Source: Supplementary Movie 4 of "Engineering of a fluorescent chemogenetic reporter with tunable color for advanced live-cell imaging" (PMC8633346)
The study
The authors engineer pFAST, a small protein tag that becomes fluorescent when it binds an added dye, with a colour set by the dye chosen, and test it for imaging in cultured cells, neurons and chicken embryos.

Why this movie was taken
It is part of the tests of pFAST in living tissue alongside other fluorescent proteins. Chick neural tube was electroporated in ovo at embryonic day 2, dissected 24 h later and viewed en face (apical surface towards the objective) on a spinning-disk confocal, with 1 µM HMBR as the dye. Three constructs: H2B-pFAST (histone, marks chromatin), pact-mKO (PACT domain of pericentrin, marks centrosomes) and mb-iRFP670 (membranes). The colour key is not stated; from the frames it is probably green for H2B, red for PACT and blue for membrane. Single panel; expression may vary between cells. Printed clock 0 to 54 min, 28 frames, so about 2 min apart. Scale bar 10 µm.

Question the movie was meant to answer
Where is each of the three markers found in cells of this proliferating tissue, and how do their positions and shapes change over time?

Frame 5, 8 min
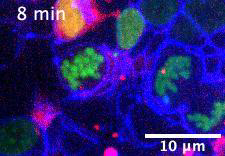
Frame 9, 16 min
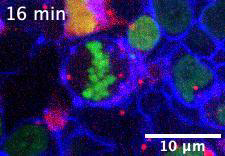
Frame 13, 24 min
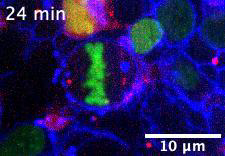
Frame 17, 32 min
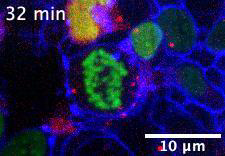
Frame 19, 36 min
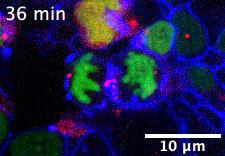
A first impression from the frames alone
Metaphase spindle makes two one-sided swings of similar size and divides on return to the same home angle. Seen: the plate is near its home angle at 16 min, leans about 45-50° by 20 min, is home at 24-26 min, leans about 40° the same way by 30 min, and is home again as chromatids part at 32 min. The peaks are about 10 min apart, and no comparable swing goes the other way. The chromosome arc at 12-14 min already leans in the excursion direction, so a cycle may have started earlier. Known: metaphase plates in neural progenitors often rotate. Inference: a one-sided swing with a fixed return point looks less like random search and more like one cortical site pulling and letting go against a restoring cue such as cell shape, a junction or a cortical LGN/NuMA domain. Anaphase on return may be coincidence or may lock the spindle at its stable angle. Two cycles in one cell cannot establish a rhythm.

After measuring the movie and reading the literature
Dividing cell's spindle swings twice, then splits
In one chick neural-tube cell the chromosome plate swings about 55° and then about 38° to the same side and comes back each time before dividing, but neither of two other dividing cells does this, so no rule about a fixed resting angle is shown.

Before a cell divides, its chromosomes line up as a plate at the middle of the spindle. The first reader saw this plate, in one chick neural-tube progenitor, lean over and return twice before division, and proposed a resting angle with one pulling site.

What counts against that idea comes first. The double swing was found in 1 of 3 cells measured; anaphase at an earlier held angle in 0 of the 2 others. In Movie 3 a progenitor swings as widely (-60°, 22°, 13°, 58°, 41°) and divides at about 40°. In the first dividing cell of this movie the plate sits at -2° to -15° and turns past -30° in anaphase. Both records are too short to contain two cycles. No force-generating protein is labelled and only one plane is shown, so cause and tilt cannot be tested.

The motion itself is real. The plate is upright at 16 min (-2°), leans 54° at 20 min, is upright at 24-26 min, leans 33-38° at 28-30 min, and is within about 12° of upright as chromatids part at 32 min. Centrosomes confirm the first swing and the returns. Surrounding tissue turns less than 1°, by a method that recovers an imposed 5° turn. Poles and plate disagree by about 20° at 22 and 28 min, and the right pole is lost in the second swing, so the second peak is less certain.

The cell is nearly round and its weak long axis drifts; the same fit does detect a visibly elongated cell. Random turning of similar step size gives the whole pattern in 1-4.5% of runs. That is uncommon and speaks mildly for a real pattern, but it was chosen after viewing. A 9.5 min cycle fits the plate (p 0.02), less so the poles (p 0.08). 'Anaphase on return' means only that it began within a two-minute, roughly 30° movement.

The paper shows this division without discussing rotation, and Fig. 5j prints only an upright plate. The nearest paper I opened describes Xenopus epithelial spindles that rotate, then oscillate, with anaphase correlated with cortical contact on the final axis. Wandering spindles are also described in fly wing discs and organoid radial glia.

My conclusion: a clear example of known metaphase spindle rotation. The one-sided, home-angle version rests on one cell, about 6% likely. Fast 3D pole tracking in many cells would decide.

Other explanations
1) True one-sided oscillation from one cortical pulling site with a restoring cue. For: two swings to one side, return within 4°, low null rates. Against: nine time points, no force-generator marker, 0 of 2 other cells. About 8%.
2) Cell long axis as the restoring cue. Against: fitted aspect ratio 1.06-1.17 and the weak long axis drifts from about +32° to -17°. The same fit reads 1.55 in the visibly elongating Movie 2 cell and 1.14-1.18 before it, so it can see elongation. About 5%, overlapping with 1.
3) Oscillation that locks anaphase at the final axis, as in Xenopus epithelium. For: anaphase figure within 10-15° of the earlier angle. Against: the last plate was at 38°, so onset fell somewhere in a 2 min, roughly 30° movement; 0 of 2 other cells. About 10%, overlapping with 1.
4) Out-of-plane tilt or refocusing. For: right pole lost at 28-30 min, plate/pole mismatch about 20°. Against: narrow plate, constant length, both poles in plane through the first swing. As main cause about 5%; as a contributor to the second swing, plausible.
5) Stage or tissue rotation: excluded.
6) Faster motion aliased by 2 min sampling: cannot be excluded; mismatches would fit it or a bent spindle.

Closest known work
Nearest opened: PMC5839792 (passages), Xenopus embryonic epithelium; it cites Larson and Bement 2017, 100 cells, for slow metaphase rotation to the cell long axis, then rapid oscillation to and from the cortex, with anaphase correlated with poles contacting the cortex on the final axis. Same: epithelial metaphase spindle rotation and oscillation linked to the final axis. Differs: species, nearly round chick cell, repeated large angular swing, coarse sampling. Left as new: only one chick cell's two same-side angular swings.
PMC4958339 (passages): Drosophila wing disc; spindle angles vary widely through prometaphase and metaphase and do not predict division orientation until anaphase. Differs: angle to the tissue plane, not within it.
PMC12179144 (passages): organoid radial glia, spindle rotation measured at 5 min intervals and increased by Hedgehog activation, with fewer and shorter astral microtubules. Differs: no return angle in the passages read.
PMC3814721 (searched within): no match for oscillation or rotation.
Not opened, from memory only: Larson and Bement 2017 itself (a check failed), Peyre 2011 in chick (a check failed on a remembered id), Adams 1996 and Haydar 2003 on neuroepithelial plate rotation. Searches 25, 27 and 35 did not return them.

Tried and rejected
Whole-tissue rotation (registration a check, positive control): rejected. Cell long axis as home angle (ellipse fit a check, positive control): cell too round, axis drifts. Periodicity: plate R2 0.92, p 0.02; poles R2 0.85, p 0.08, on nine autocorrelated, post hoc points; not accepted as a rhythm. Simulated nulls: pattern in 1-4.5%. Repeat in Movie 3 and in the first cell of Movie 4: large rotation in 1 of these 2, the pattern in 0 of 2. Movie 2: no marker for spindle angle. Second dividing cell at the top of Movie 3: at the frame edge, no clean plate series, not counted.

